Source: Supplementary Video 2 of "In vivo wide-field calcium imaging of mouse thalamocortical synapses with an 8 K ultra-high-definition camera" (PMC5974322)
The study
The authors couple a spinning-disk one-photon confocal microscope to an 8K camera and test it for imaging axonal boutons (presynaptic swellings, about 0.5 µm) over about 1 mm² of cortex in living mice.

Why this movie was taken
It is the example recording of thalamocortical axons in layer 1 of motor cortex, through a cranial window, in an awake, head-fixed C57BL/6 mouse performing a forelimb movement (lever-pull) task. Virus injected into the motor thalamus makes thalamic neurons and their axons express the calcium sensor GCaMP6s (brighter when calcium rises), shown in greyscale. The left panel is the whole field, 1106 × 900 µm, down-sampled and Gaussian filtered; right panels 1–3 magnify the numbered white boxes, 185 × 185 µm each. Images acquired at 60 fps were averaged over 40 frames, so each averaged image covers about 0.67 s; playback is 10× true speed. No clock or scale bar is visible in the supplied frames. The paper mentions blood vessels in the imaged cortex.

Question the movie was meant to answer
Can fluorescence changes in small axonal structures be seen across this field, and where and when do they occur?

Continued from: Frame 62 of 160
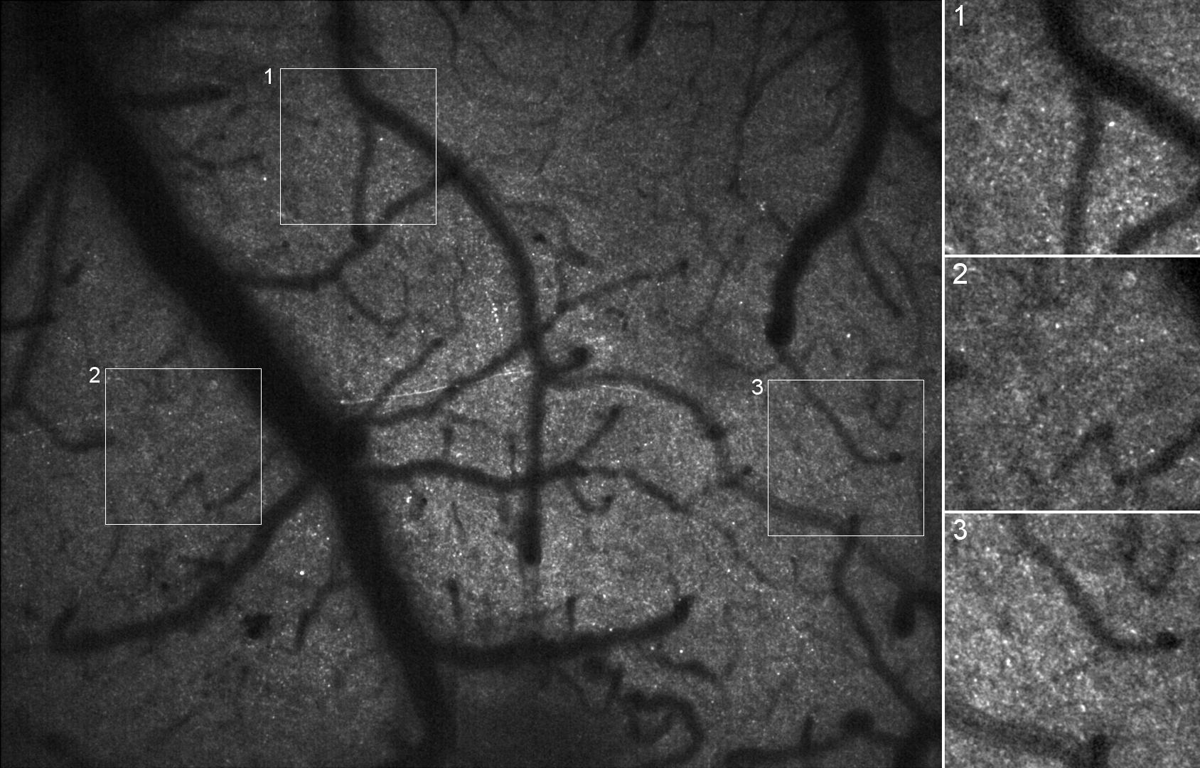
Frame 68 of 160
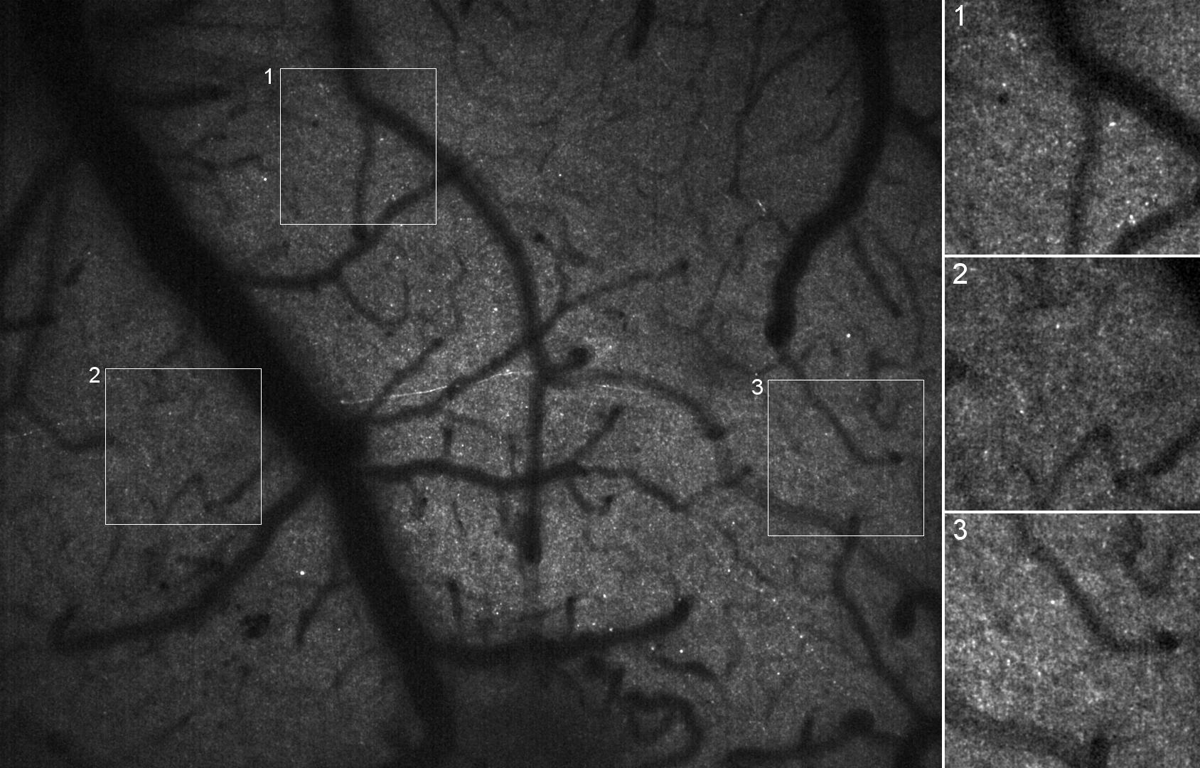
The thalamic axon population reaches the peak of this shared bout and then recovers. Layer 1 haze peaks at about frame 63, stays high through 65, then falls over the next 2 s, a pace that fits calcium clearance and slow GCaMP6s decay. The bead row beside the central vessel fades back to little more than its standing punctum, and the puncta beside the small vessel below the large branch point are lost too.

Region 3 offers a good new candidate. A short, irregular chain of puncta emerges below its vessel at frame 63, is clearest at 64, halves by 65 and is largely gone by 67, while that vessel stays sharp. Neighbouring boutons on one axon probably fired together. The chain peaks about 1.3 s after the bead row, so different axons seem to join the bout at different moments.

The cluster beside region 1's lower vessel stands out at frames 66-69, again as the haze falls, as it did around frame 44. The bright beaded axon and nearby standing puncta show no matching gain, so late firing is a better reading than refocusing, though the cluster's signal is weak.

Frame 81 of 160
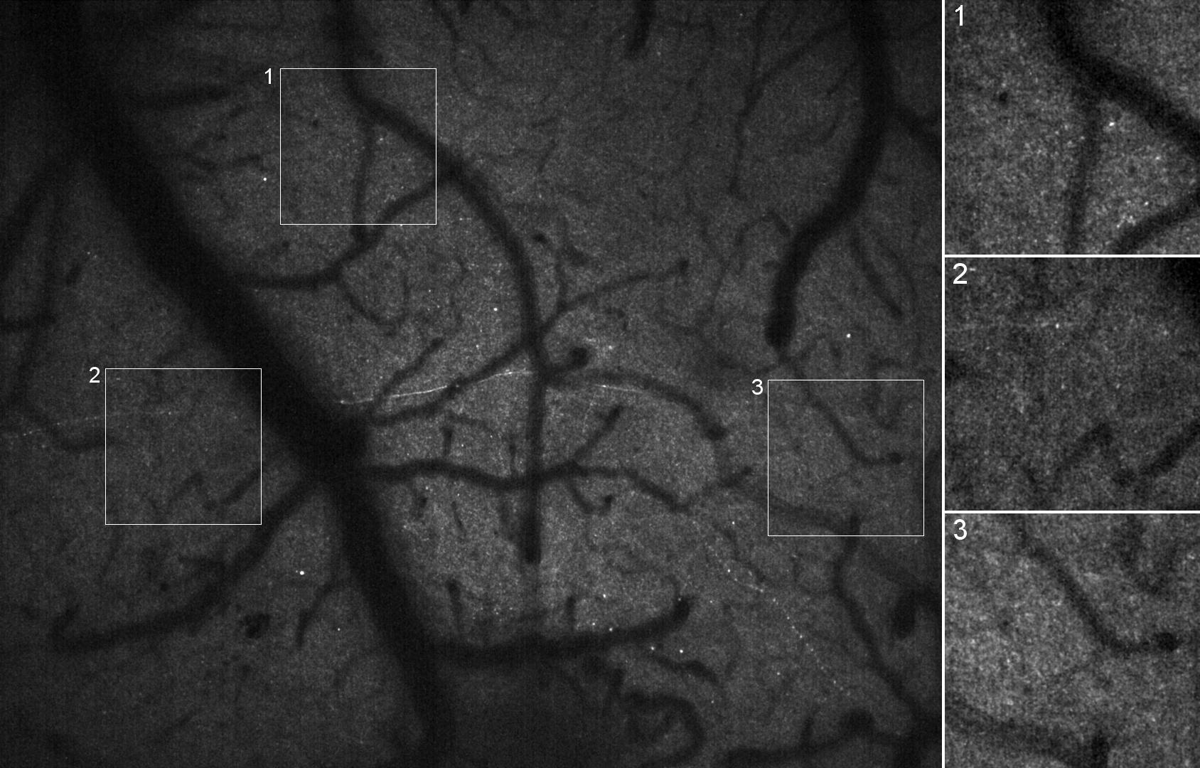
The thalamic axon population stays in a quiet phase for about 9 s, with no new field-wide volley. Layer 1 haze drifts down to a low level with only slight ripples, and the beaded axon below region 3 and the continuous axon stay visible, so focus probably stays steady. The cluster beside region 1's lower vessel dims by frame 70 to faint points.

Against this calm, region 2 gives a clean local candidate. A tight cluster of puncta left of its fine vessels is faint through frame 77, brightens sharply at 79 and is nearly gone by 81, while the vessels and the persistent punctum above hold. It is the group that brightened around frames 23 and 49, each time in a lull. Neighbouring boutons, on one axon or several, probably took up calcium together in a brief burst, independent of the shared bouts. Their repetition with steady surroundings makes a chance depth shift unlikely.

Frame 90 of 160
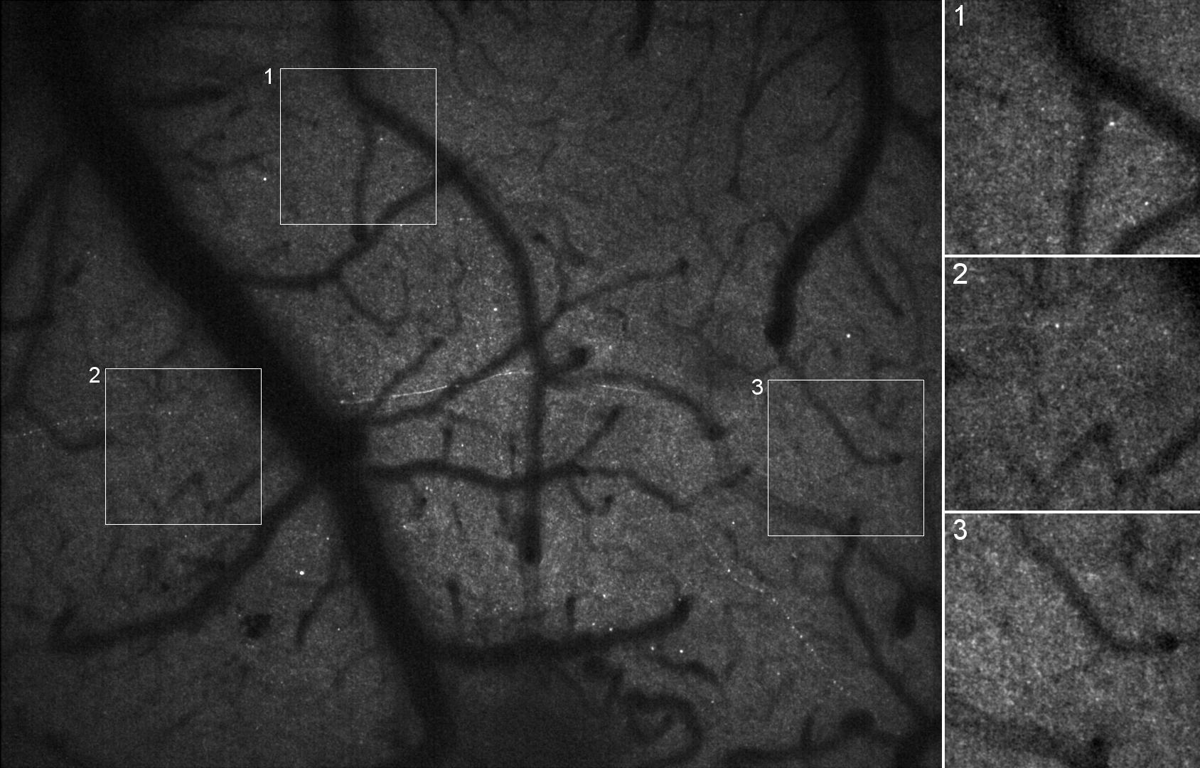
The thalamic axon population remains in its quiet phase for another 6 s or so, with no field-wide rise in layer 1 haze and no new bead row beside the central vessel. The beaded axon below region 3, the continuous axon, the bead row approaching region 2 and region 2's persistent punctum all keep their brightness, so the tissue probably holds its depth. The lull now approaches 15 s, which suggests shared volleys come in bouts rather than at a fixed rhythm. Without a lever trace, it cannot be tied to a pause in movement.

The main change comes in the last frame. Fine detail softens slightly at frame 90 and the vessel along region 3's lower edge starts to darken, while the haze lifts only from its low point at 89 back to the level of the lull. The mouse may be starting to move before any clear volley. The cluster beside region 1's lower vessel remains at the faint level it had reached early in the lull.

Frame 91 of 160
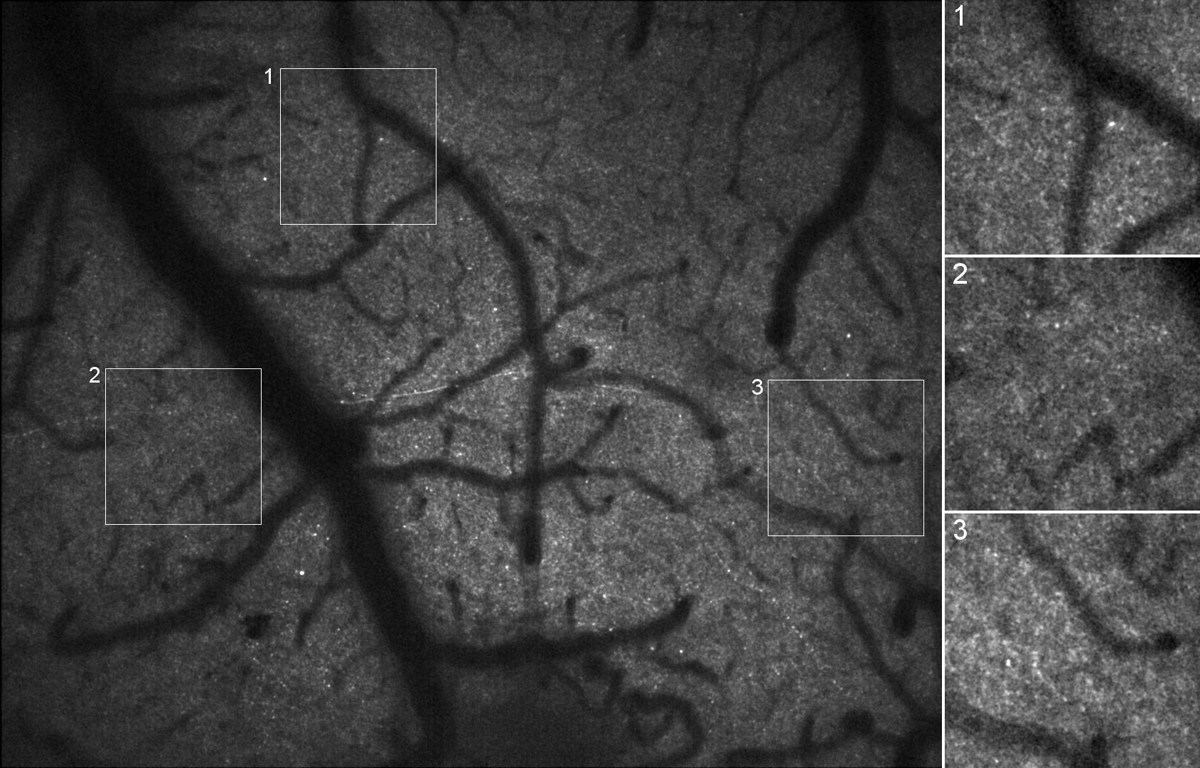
The thalamic axon population probably leaves its quiet phase with a new shared volley, the first to begin in about 20 s. Layer 1 haze rises by nearly a fifth across the field within one averaged frame (about 0.67 s), and region 3 gains puncta below its vessel. A short row begins to emerge there about 45 µm from the chain seen around frame 64, so it probably belongs to a different axon; it lies where puncta brightened at frames 14-15. The bead row beside the central vessel stays dark. This volley therefore seems to recruit a partly different set of axons.

Fine detail, already slightly soft at frame 90, softens much more here, so movement accompanies the onset and may have started just before it. The beaded axon below region 3 and the continuous axon keep their own signal within a brighter background, which argues against a large loss of focus. The vessel along region 3's lower edge darkens further, a change it has also made alone. Whether the new puncta decay on their own will help separate calcium entry from refocusing.

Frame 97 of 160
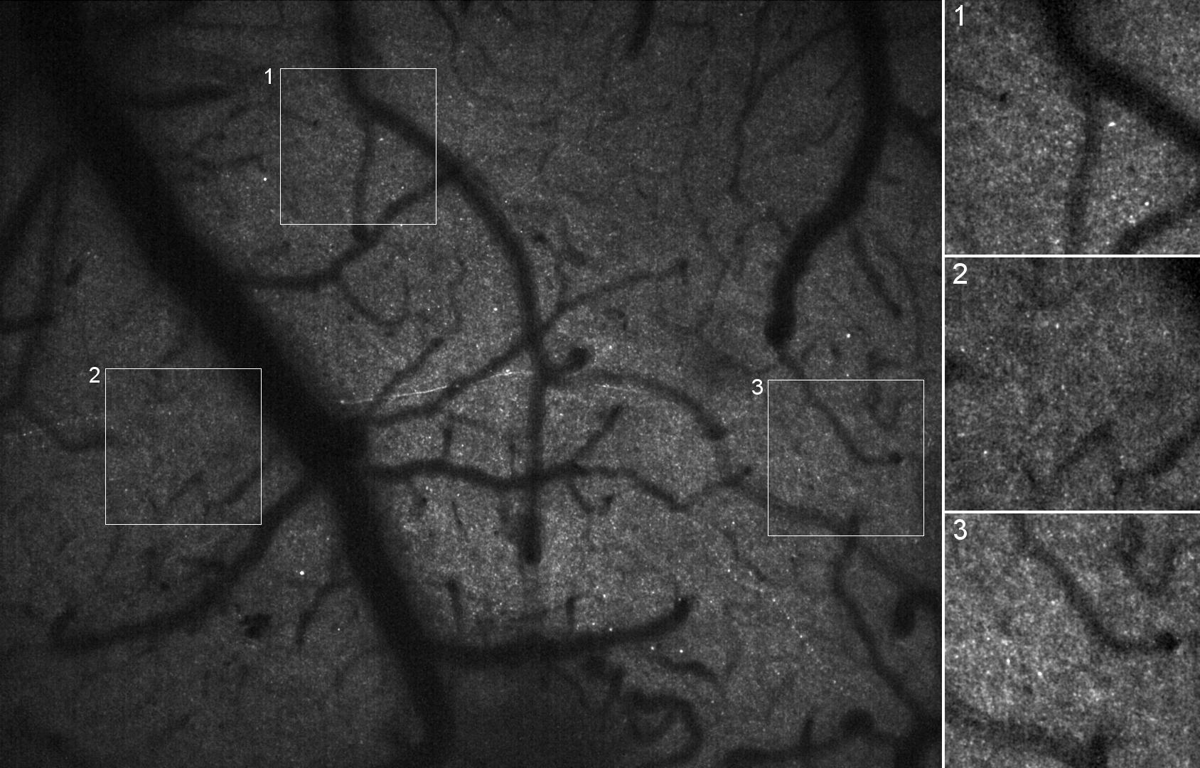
The thalamic axon population peaks and then winds down from the shared volley that began at frame 91. Layer 1 haze peaks at frames 92–93, about a quarter above its resting level, then falls over the next 2–3 s, a slower decline than the onset, as expected if firing stops and boutons clear calcium while GCaMP6s releases it slowly. In region 3, the puncta below the vessel are brightest at frame 92, still visible at 93 and much weaker from 94; neighbouring boutons there probably shared a brief burst.

The decay favours calcium clearance over refocusing. Fine detail recovers by about frames 94-95 while the haze is still raised, and the beaded axon below region 3 and the continuous axon change little as the haze drops around them.

Other boutons peak later. A few puncta beyond region 3's lower edge stand out at 93-94, and the cluster beside region 1's lower vessel appears at 94-96, about 2-3 s after onset, as in the bouts near frames 44 and 66. The bead row beside the central vessel stays dark throughout, so bouts differ in the axons they recruit.

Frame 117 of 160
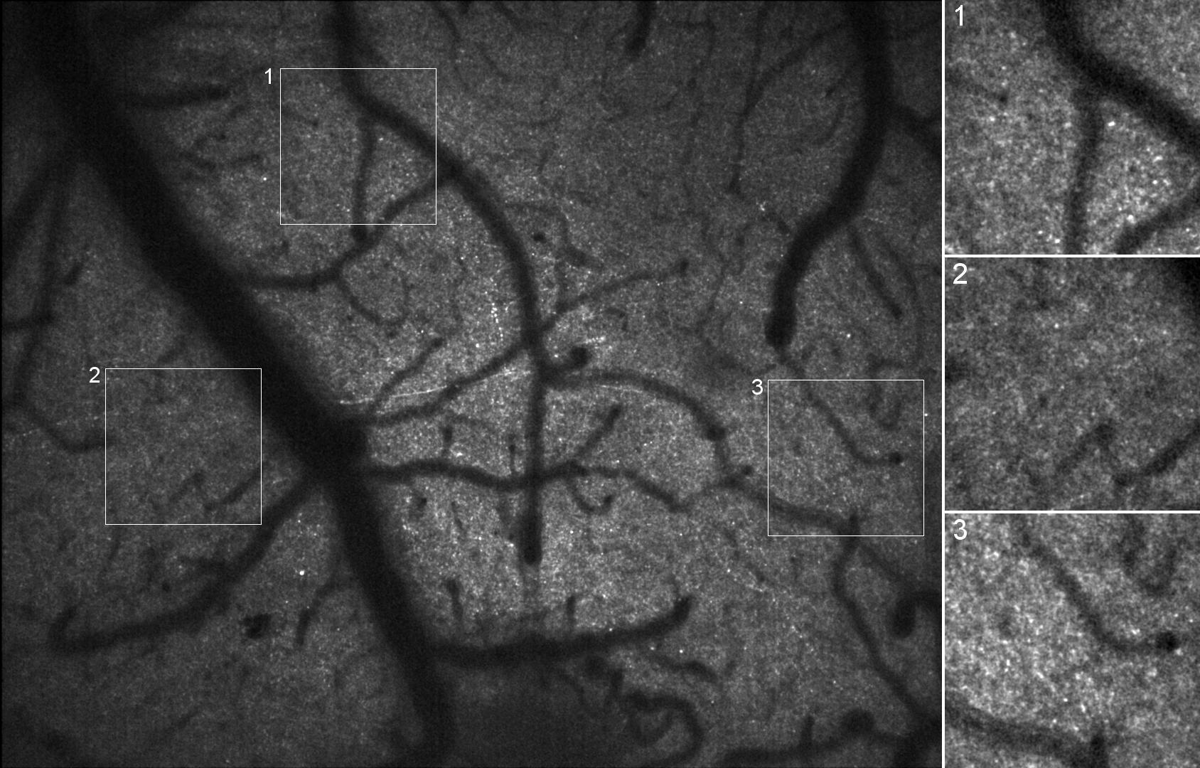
Thalamic axons pass through two smaller shared rises and then begin a full volley. Layer 1 haze lifts slightly at frames 101-103, then by about 14% around frame 109, falling back within 3 s, before a third, much larger rise starts at 116 and reaches about 27% by 117. The bead row beside the central vessel stays dark during the small rises, so only some axons, or fewer spikes, probably contributed.

At frame 116 the bead row lights again along the same short path, about 34 s after it last faded, and puncta crowd region 3 and the wedge between region 1's vessels. A bright streak beside the looped branch, across that vessel, returns with it. The fine pattern of puncta resembles those of frames 13-14 and 61-63, so the same group of axons is probably recruited as a set, as expected if one kind of movement drives them.

Fine detail softens at frames 116-117, so the brain moves at onset. The continuous axon, the beaded axon below region 3 and region 2's persistent punctum keep their signal in the brighter neuropil, so loss of focus explains little of the rise.

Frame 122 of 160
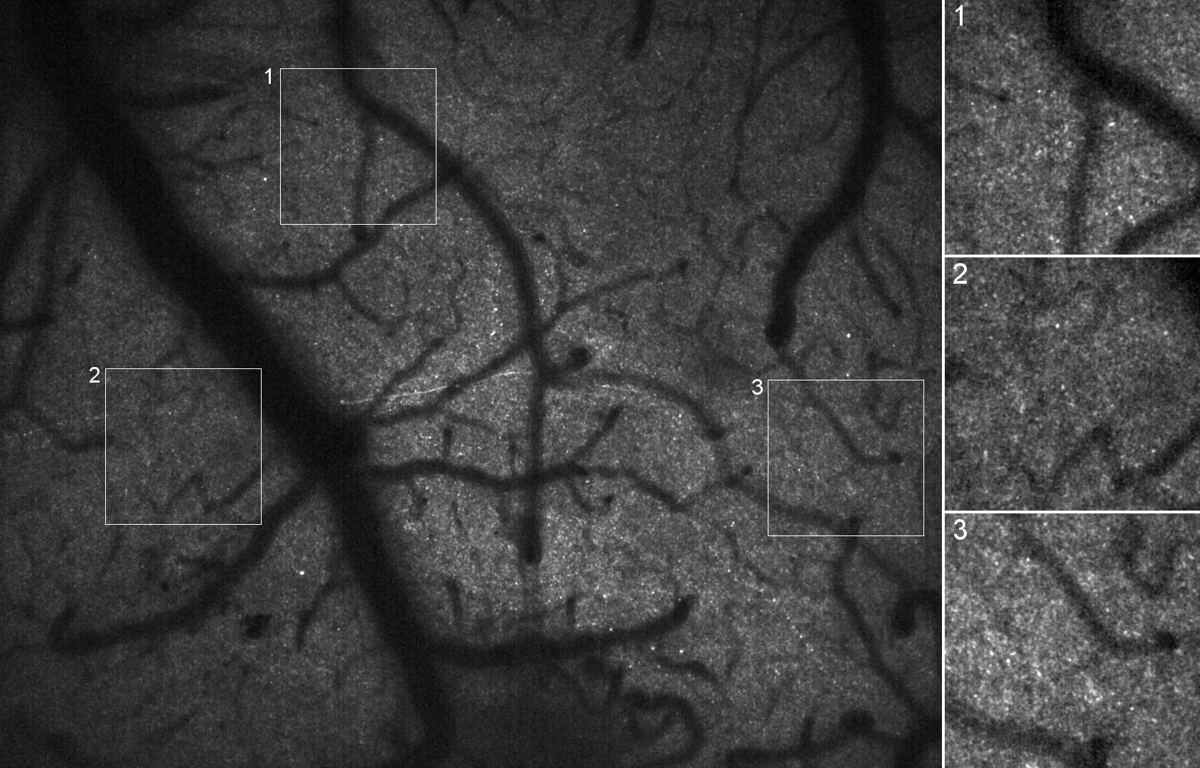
The thalamic axon population peaks at the start of this interval, about 30% above rest at frame 118, then winds down from its shared volley over the next 2–3 s, consistent with firing stopping and boutons clearing calcium while GCaMP6s releases it slowly. At the peak, a short oblique chain of puncta lights up below region 3's vessel. It weakens at frames 119–120 and is essentially gone by 122, while the vessel stays sharp. This is the chain of frames 63–66, and again it peaks after the bead row beside the central vessel has lit, by about 1.3 s. The same two axons may thus be recruited in the same order.

The punctum beyond region 3's outer edge, bright at frames 41–44, is also on from 117 to 120. The bead row fades more gradually, to its resting level by about frame 122. The beaded axon below region 3 and the continuous axon keep nearly the same signal throughout, while chain, bead row and haze fall at different rates, which is hard to explain by one return of focus.

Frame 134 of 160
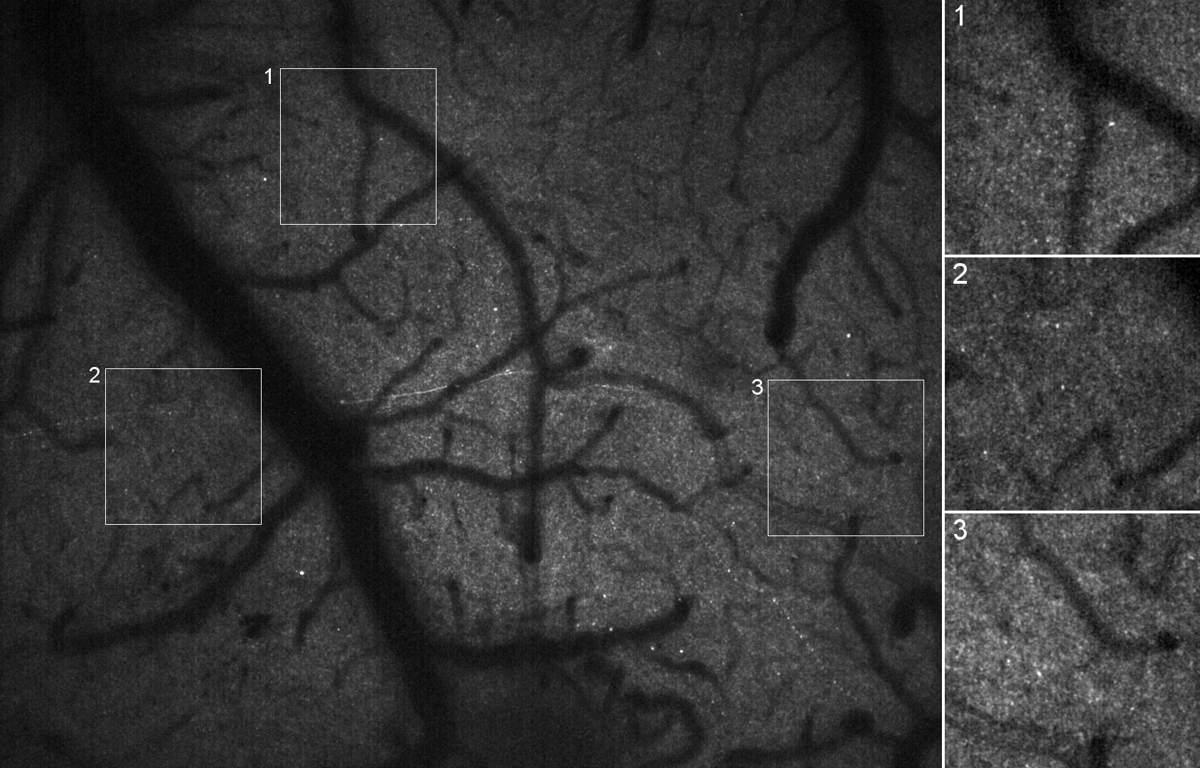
The thalamic axon population winds down to a low level over about 8 s, interrupted by a second, smaller shared rise. Layer 1 haze settles near frame 123, ripples at 125, then jumps at 128 within one averaged frame, with puncta scattered in regions 1 and 3, and falls to a low level by 134. The bead row beside the central vessel relights weakly at 129–131, so its axon probably takes part again, with fewer spikes than in the preceding volley. Fine detail softens at 128–129, so this rise, too, probably accompanies a movement.

Region 1 offers the more local candidate. The cluster beside its lower vessel is clearest at frame 124, weaker at 126 and essentially gone by 128, while the vessel and bright punctum above hold. The cluster also stood out late in the bouts near frames 44, 68 and 95, so its boutons may fire late in many bouts.

By frame 134 the bead row is down to its standing punctum, consistent with calcium clearance. Region 3's lower vessel turns pale while the bead row approaching region 2 and the other vessels stay steady, so its blood content, rather than the tissue's depth, has probably changed.

